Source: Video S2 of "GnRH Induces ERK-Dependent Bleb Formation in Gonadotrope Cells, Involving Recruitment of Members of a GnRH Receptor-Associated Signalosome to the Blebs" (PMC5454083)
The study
The authors add the hormone GnRH to LβT2 cells, an immortalised pituitary gonadotrope line, and use live confocal imaging, fluorescently tagged proteins and inhibitors to study how the cells respond and what the signalling kinase ERK1/2 does in that response.

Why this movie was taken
It follows ERK together with the GnRH receptor in living cells given GnRH. Cells were transfected with GnRHR-mCherry (the GnRH receptor, red) and ERK2-GFP (green), serum-starved for 16 h in 0.1% serum, then treated with 10 nM GnRH. The movie is a single panel with the two colours overlaid; no inhibitor is mentioned. The caption gives the treatment as 0-15 min. The methods give one image every 10 s, but 41 frames at that rate would cover only about 7 min, so the exact frame interval is unsure. It is also not stated whether the first frame is before or just after GnRH is added. No clock or scale bar is visible in the frames seen.

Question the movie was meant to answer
After GnRH is added, does the shape or outline of the cell change, and where in the cell are the receptor and ERK2 over time?

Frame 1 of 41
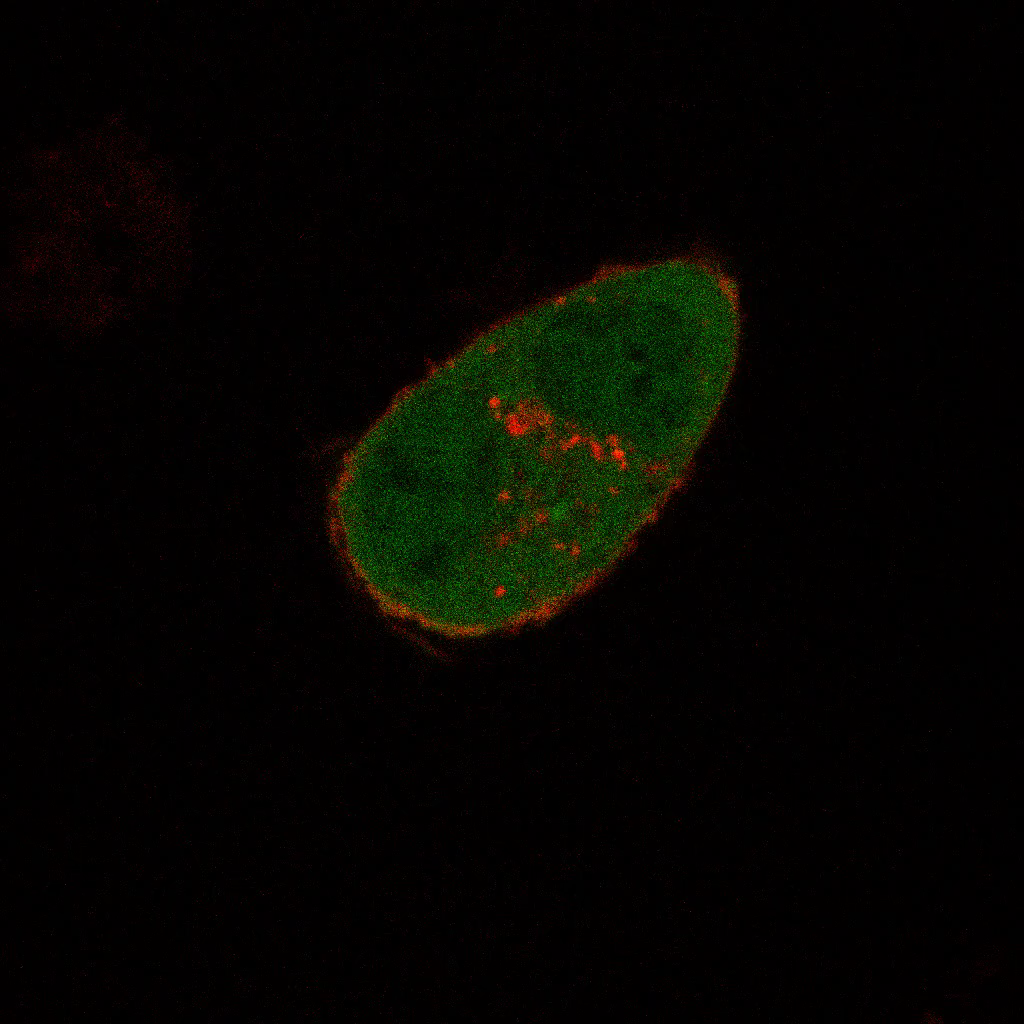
This gonadotrope-line cell appears to be at or near rest, with its receptor at the surface and its ERK2 spread through the interior. In gonadotropes, GnRH binds a Gq/11-coupled receptor. Phospholipase C then raises calcium and activates PKC, and the Raf-MEK cascade phosphorylates ERK1/2, which can enter the nucleus to drive gonadotropin gene expression or act on cytoplasmic targets. GnRH is also known to remodel actin in these cells (PMC5595155), so the experiment asks whether the cell's edge changes as receptor and kinase are followed.

GnRHR-mCherry lines the plasma membrane, where it can meet hormone, and also fills clusters deep in the cell, probably Golgi, other secretory compartments or endosomes. Overexpression may enlarge this internal pool, so it need not mean hormone-driven uptake; the mammalian receptor lacks a C-terminal tail and generally internalises slowly (PMC3021717). ERK2-GFP is diffuse and about a fifth weaker in two rounded, receptor-free regions, probably nuclei, as both contain dark, nucleolus-like patches and one has a clearer border. With no receptor-lined boundary evident between them, this may be a binucleate cell, though a tightly joined pair is possible. ERK2-GFP reports location, not phosphorylation.

The outline is a smooth oval with only tiny projections, as expected after serum starvation, but whether GnRH has already arrived is unknown.

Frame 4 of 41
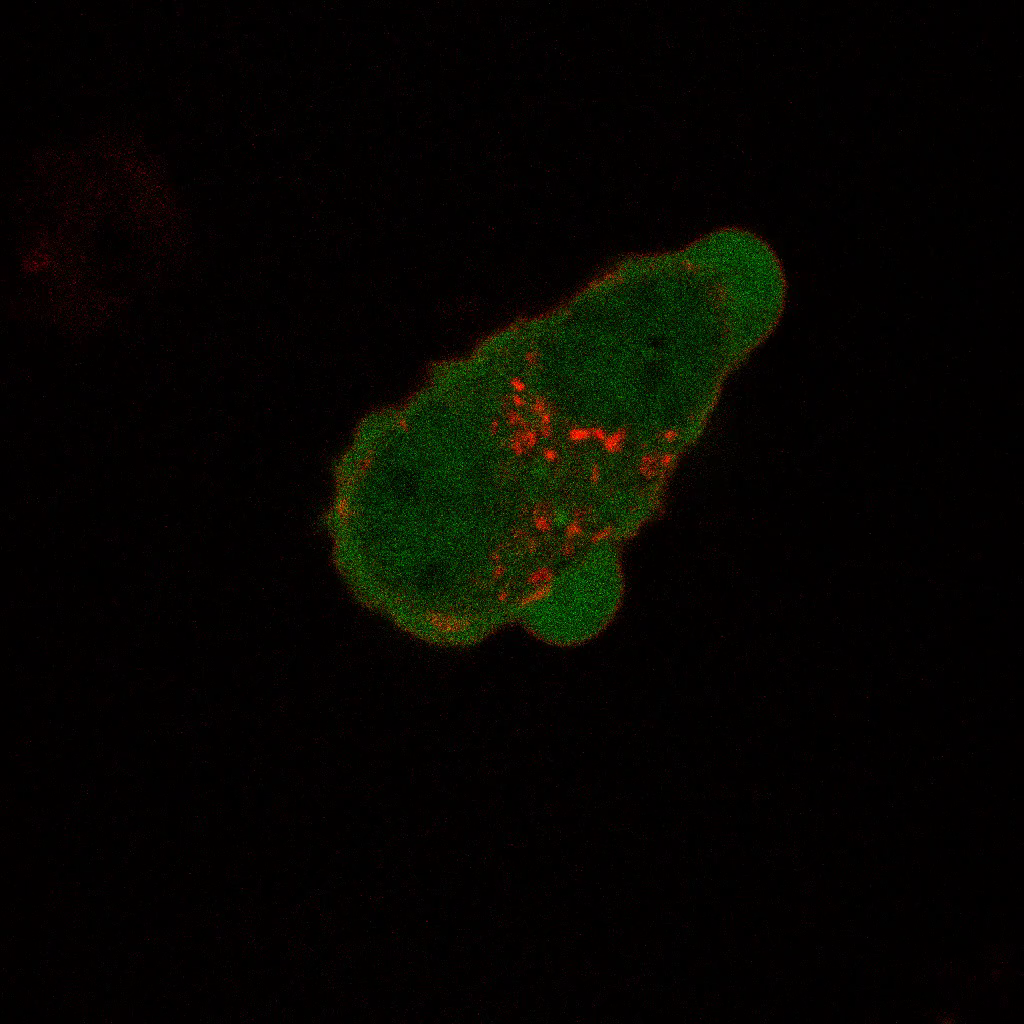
The cell has begun to bleb, and its surface receptor signal is falling at the same time. Probably actomyosin contraction is raising internal pressure, and cytosol is pushing the membrane out where its hold on the actin cortex fails. The surface is still nearly smooth at frame 2. By frame 3 one bud bulges from the flank beside the receptor-rich cytoplasm and a smaller one from the pole by the clearer nucleus; by frame 4 both are large, smooth domes, with lower swellings at the opposite end. Such speed and roundness suit pressure-driven expansion better than actin-driven lamellipodia. Gq-coupled calcium, PKC or Rho signalling could trigger this, but without a control, light or handling stress remains possible.

The GnRHR-mCherry rim loses about a third of its brightness between frames 1 and 4. The loss is under way by frame 2, before any bleb shows, and includes stretches of edge that stay in place. Folded, receptor-rich membrane may be opening out to cover the blebs, as folds do in zebrafish germ cells (PMC6391022). Receptor uptake or a focus shift could add to it; GnRH can lower surface mouse receptor in other cells (PMC3021717).

ERK2-GFP fills the blebs more brightly than the cell body, probably because fluid cytosol enters while organelles stay behind. Receptor clusters stay out, and a receptor-rich band persists at the bases, perhaps marking the former cell edge. The nuclei remain dimmer than the cytoplasm, so net nuclear entry of ERK2 is not evident.

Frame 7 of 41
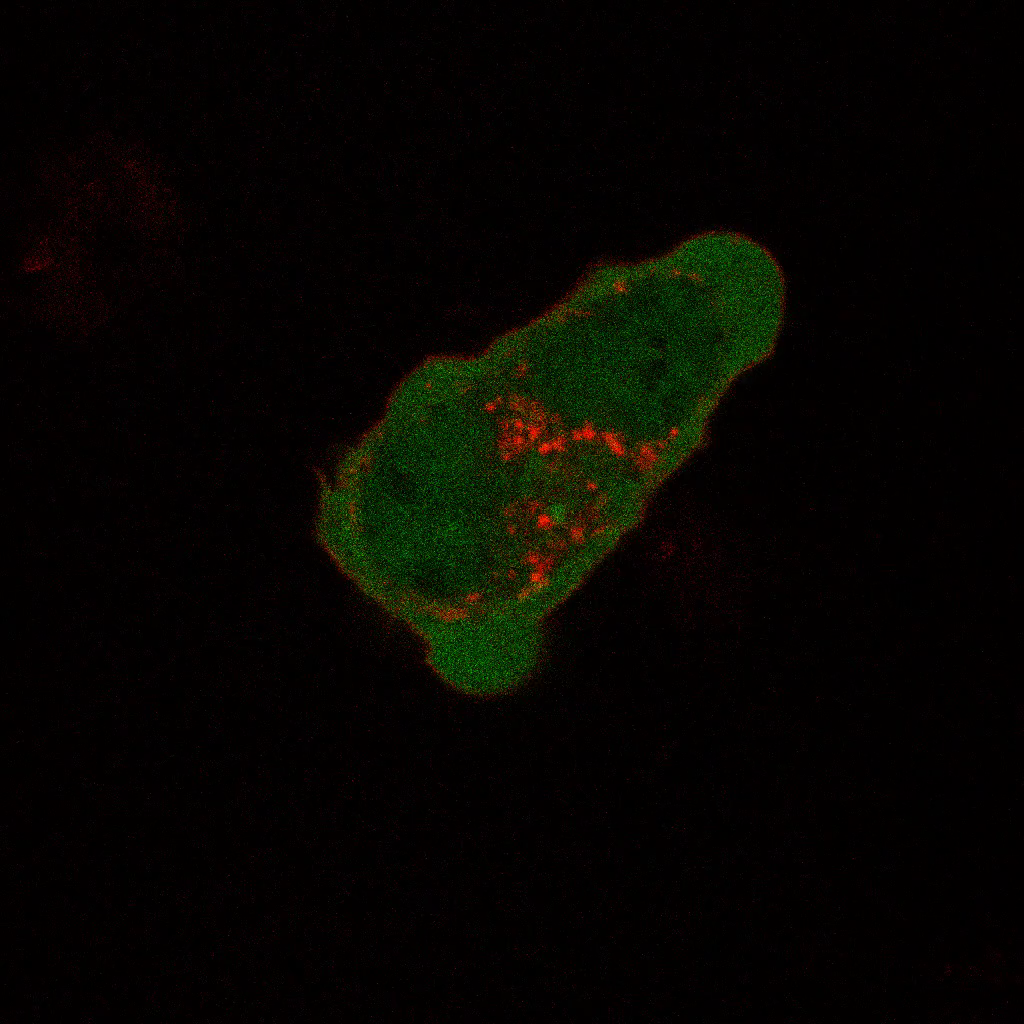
The cell is now cycling its blebs, withdrawing one as it raises another beside it. The flank bleb flattens over frames 5 and 6 and is gone by frame 7, leaving a nearly straight edge. In that last step a new dome bursts out around the adjacent pole, where only a small pointed projection stood before. Fast growth and slower withdrawal match blebs in other cells, where actin and myosin II rebuild a cortex under the bare membrane and pull it in. Here, the returning cytosol may help inflate the next weak spot, though a bleb travelling around the edge is also possible.

The bleb by the clearer nucleus persists, but its neck widens and the receptor band at its base fades, perhaps as the old cortex there breaks down.

ERK2-GFP fills the new dome, while GnRHR-mCherry clusters shift but stay between the nuclei. Both nuclei remain dimmer than the cytoplasm, so the shape change precedes any visible nuclear accumulation of ERK2.

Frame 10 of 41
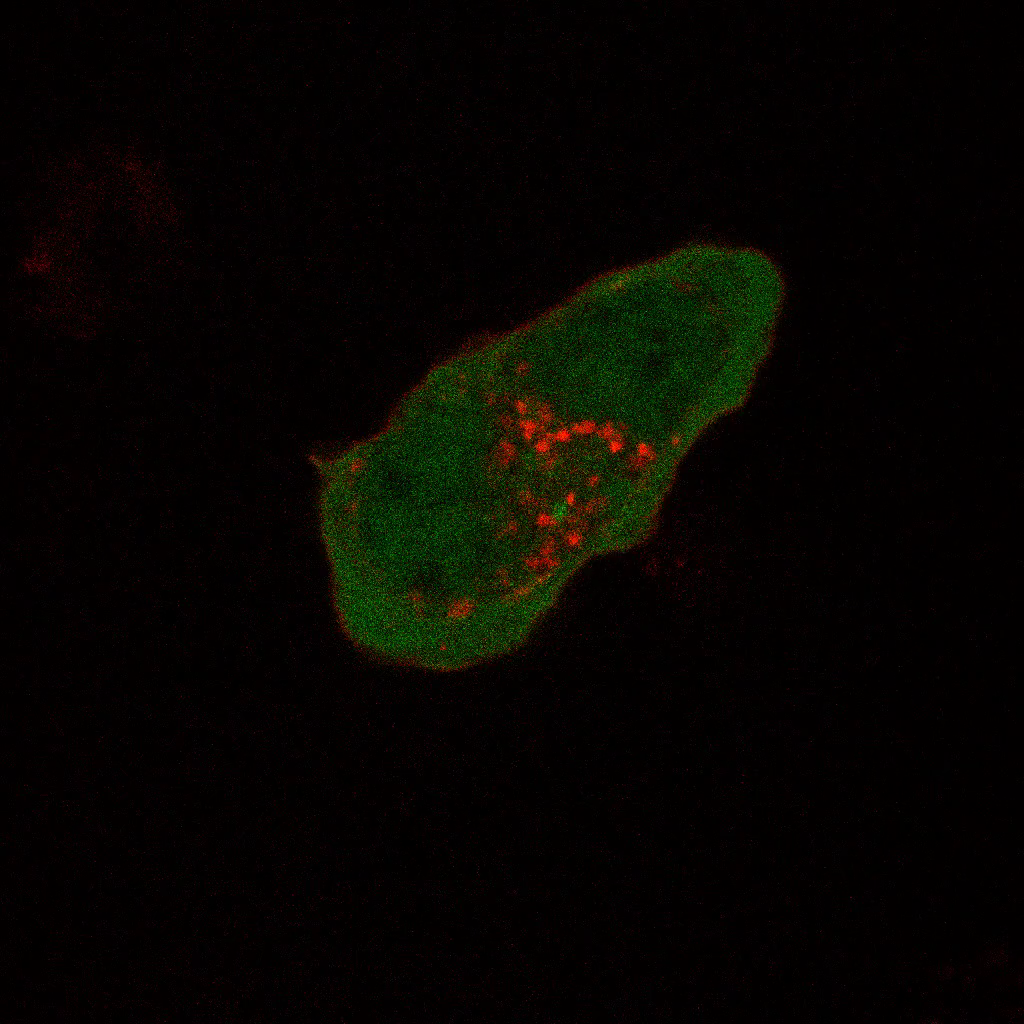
The cell keeps blebbing, but its domes now spread sideways and sink into the body rather than staying on narrow necks. The bleb at the pole farther from the clearer nucleus widens along the edge through frames 8 and 9, away from the first bleb's flank, and by frame 10 is a broad, low rim. Probably membrane peels from the cortex at the leading side while new actomyosin pulls it in behind, which strengthens the travelling-bleb idea. Meanwhile the bleb by the clearer nucleus loses its neck and flattens, and a fresh, shallow swelling rises on the first bleb's flank, so contraction probably continues.

GnRHR-mCherry still marks part of the polar bleb's base, and one small punctum now lies beyond it, suggesting that organelles can begin to re-enter. Its deep clusters look more compact, perhaps from vesicle clustering or a shift in focus, so this does not establish uptake. ERK2-GFP remains cytoplasmic and nuclear, without clear nuclear accumulation.

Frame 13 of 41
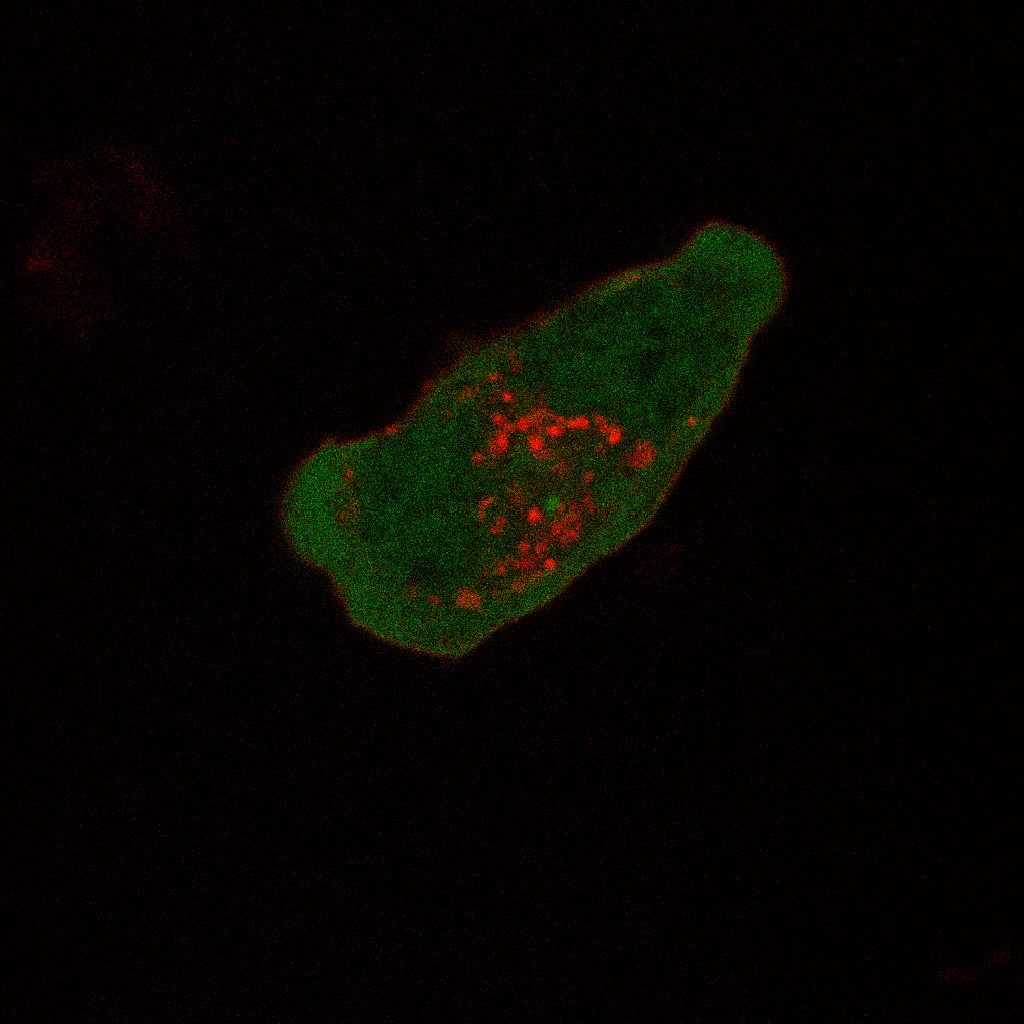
The cell is starting another round of blebbing at both ends while its older swellings retract, so contraction has not settled. The shallow swelling on the first bleb's flank shrinks over frames 11 and 12 and leaves that side nearly straight by frame 13. The broad rim at the pole farther from the clearer nucleus also thins and becomes angular, probably as a rebuilt actomyosin cortex pulls it in. Farther around that pole, membrane beside the pointed projection bulges at frame 12 and is a distinct dome by frame 13. This continues the earlier direction of travel, but the notch between dome and rim suggests a new detachment next to the old bleb. The pole by the clearer nucleus narrows, then rounds into a fresh dome.

ERK2-GFP fills both domes, while GnRHR-mCherry puncta stay at the base of the new one. A small ERK2-rich focus persists among the receptor clusters, perhaps at the centrosome or as an overexpression aggregate. Neither nucleus visibly gains ERK2.

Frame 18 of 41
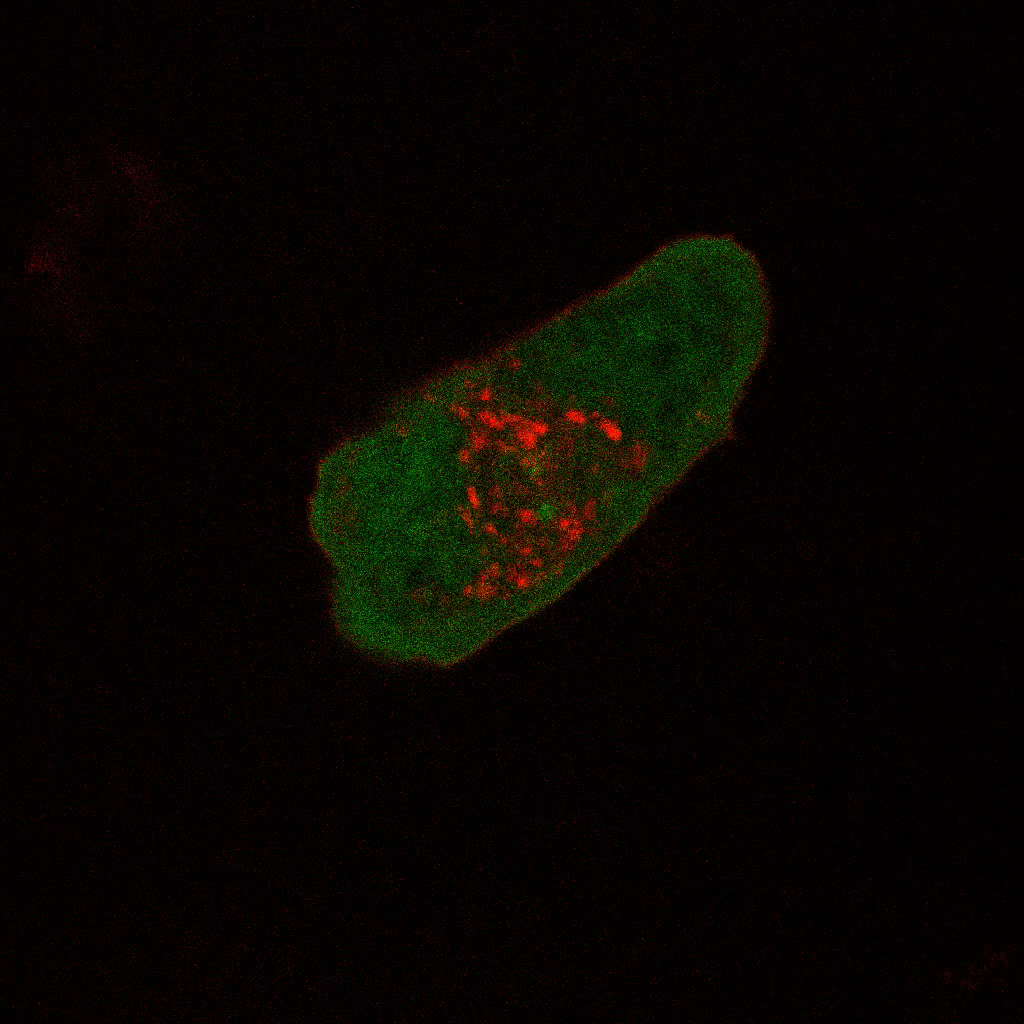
The cell is resolving its last round of blebs while a brief new one rises beside them. Both domes lose their necks over frames 14 to 16. By frame 18 the dome by the clearer nucleus has merged into a broad, rounded end, its shoulder spreading along one flank. The opposite dome has drawn back. As it sinks, the neighbouring rim beyond the dent blisters outward at frame 17 and starts to retract at frame 18, again as if pressure moves to the next weak spot. A rebuilt cortex probably reels in the membrane while cytosol and organelles refill the domes: the GnRHR-mCherry puncta that marked one base fade by frame 18.

ERK2-GFP stays dimmer in the nuclei through frame 16. In frames 17 and 18 the region of the far nucleus, beside the retracting dome, becomes as bright as the cytoplasm. This could suggest ERK entry after MEK activation, but the receptor-free area that marks this nucleus also shrinks and its border blurs. More likely the nucleus is leaving the optical section and cytoplasm is taking its place, so this is not good evidence of accumulation.

Deep GnRHR-mCherry clusters lengthen into short bars along the nuclear borders and cover about a quarter more area than at frame 13. The same shift in section could explain this, and no stream from the surface is seen.

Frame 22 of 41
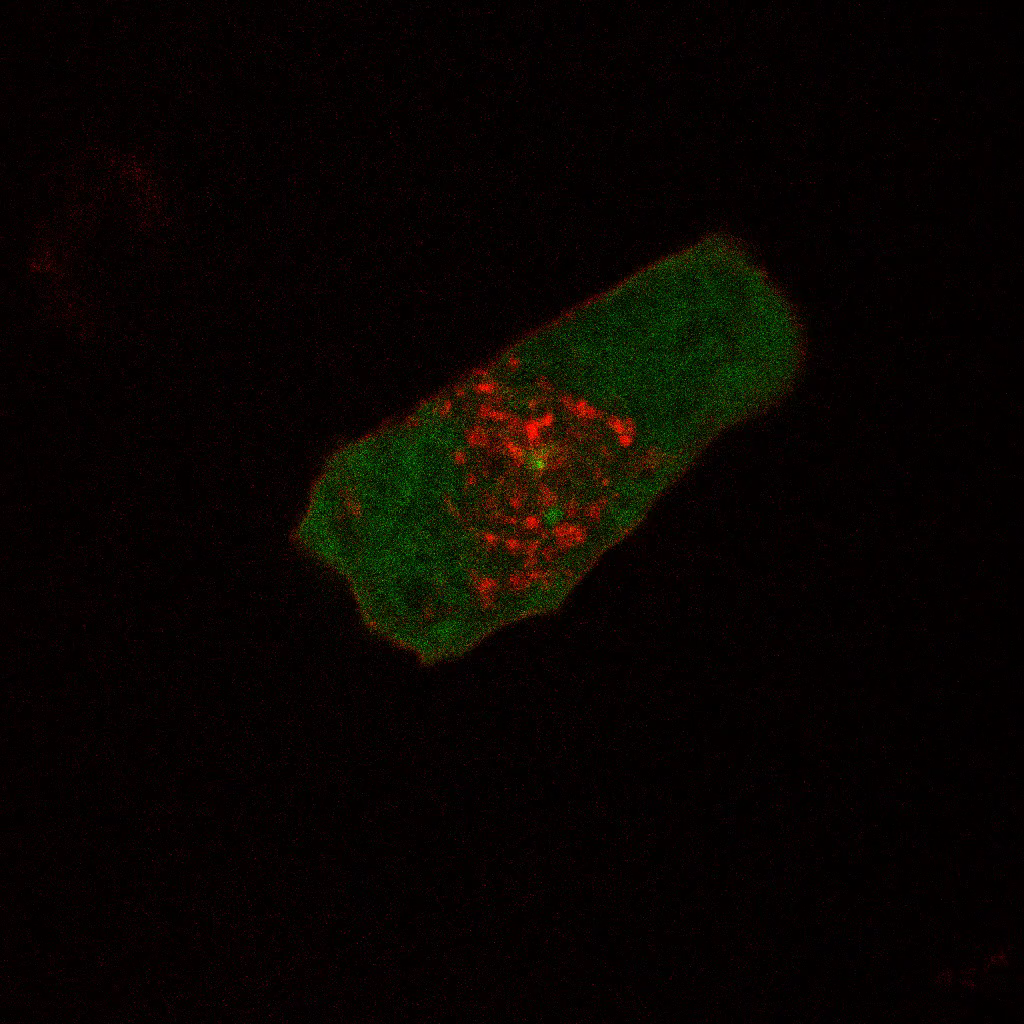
The cell is now blebbing less sharply, while the view inside it moves off the far nucleus. At the pole by the clearer nucleus, the flank shoulder is drawn in over frames 19 to 22 as membrane next to it swells into a broad, low bulge that squares off the end. This side-by-side exchange again suggests that cortex recovery in one place redirects pressure to its neighbour. The opposite pole retracts into pointed corners with shallow hollows between them, as if contractile cortex pulls inward between points still held to the substrate, though no adhesion marker shows this.

ERK2-GFP no longer dims over either nucleus, but the far nucleus has lost its receptor-free outline and faint receptor haze and patchy ERK2 now cover its place. This looks like cytoplasm above or below a nucleus, so the even ERK2 cannot be read as net nuclear entry. A second small ERK2-rich focus, barely visible before, brightens several-fold among the receptor clusters by frame 22 and partly overlaps GnRHR-mCherry. It could be a signalling endosome, a centrosomal structure or an aggregate, and the same drift in section may have brought it into view. The receptor clusters shuffle between the nuclei without a visible inward stream from the surface.

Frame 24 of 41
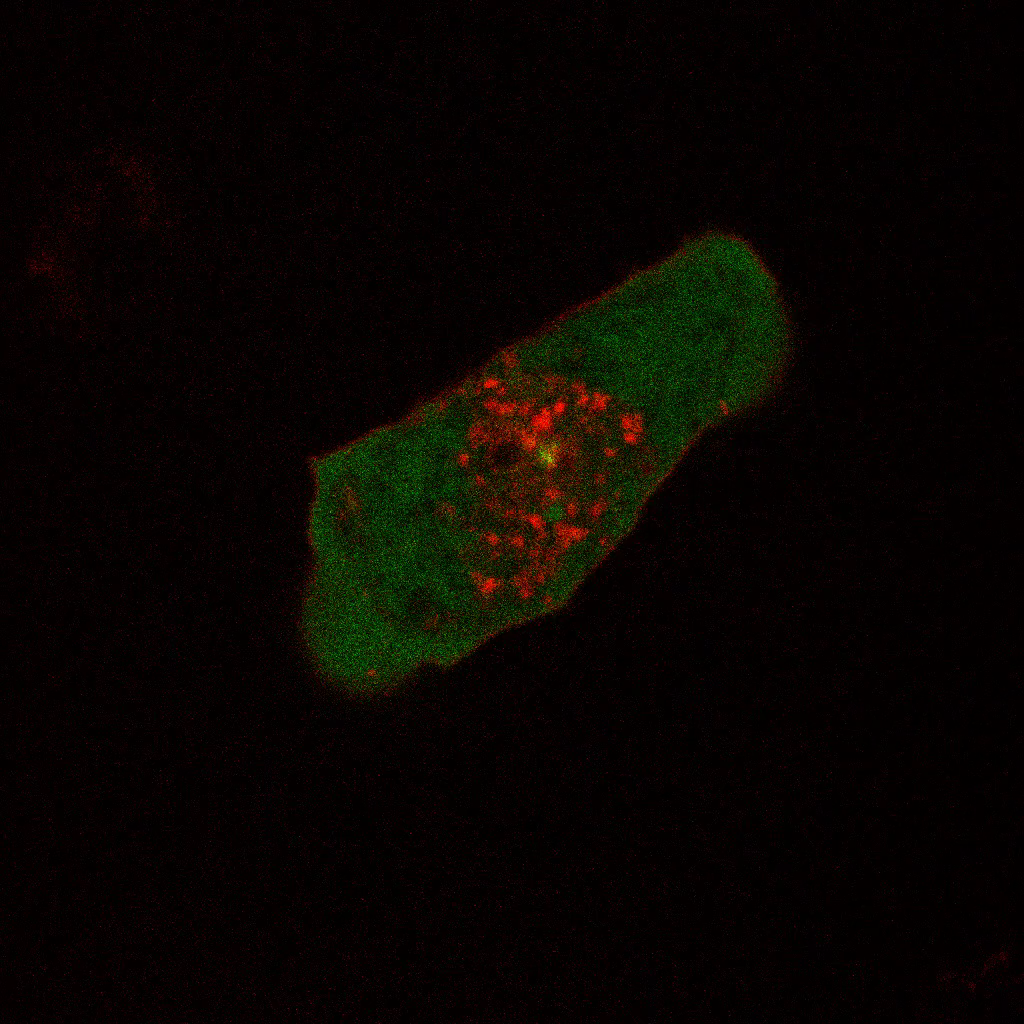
The cell has released a large new bleb after a lull, so the gentler edge in the last note was a pause rather than the end of blebbing. At the pole farther from the clearer nucleus, the edge stays angular through frame 23. By frame 24 a smooth dome fills the hollow between its corners and extends beyond the old margin. Pressure built by cortical contraction probably broke through where membrane was least held, while the neighbouring point drew in and left a sharper corner higher on the flank. The opposite end narrows slightly, so cytosol may have shifted along the cell, although this could be a local retraction.

ERK2-GFP fills the dome, while most internal GnRHR-mCherry stays between the nuclei. One receptor punctum lies in the dome, perhaps a vesicle swept in by flow.

A round void that excludes both proteins appears beside the brighter ERK2-rich focus at frame 23 and is larger by frame 24, possibly a vacuole or lipid droplet that is growing or coming into the section. Both ERK2-rich foci persist and still cannot be told apart as centrosome, endosome or aggregate. Neither nucleus shows a clear border now, so nuclear ERK2 cannot be judged.

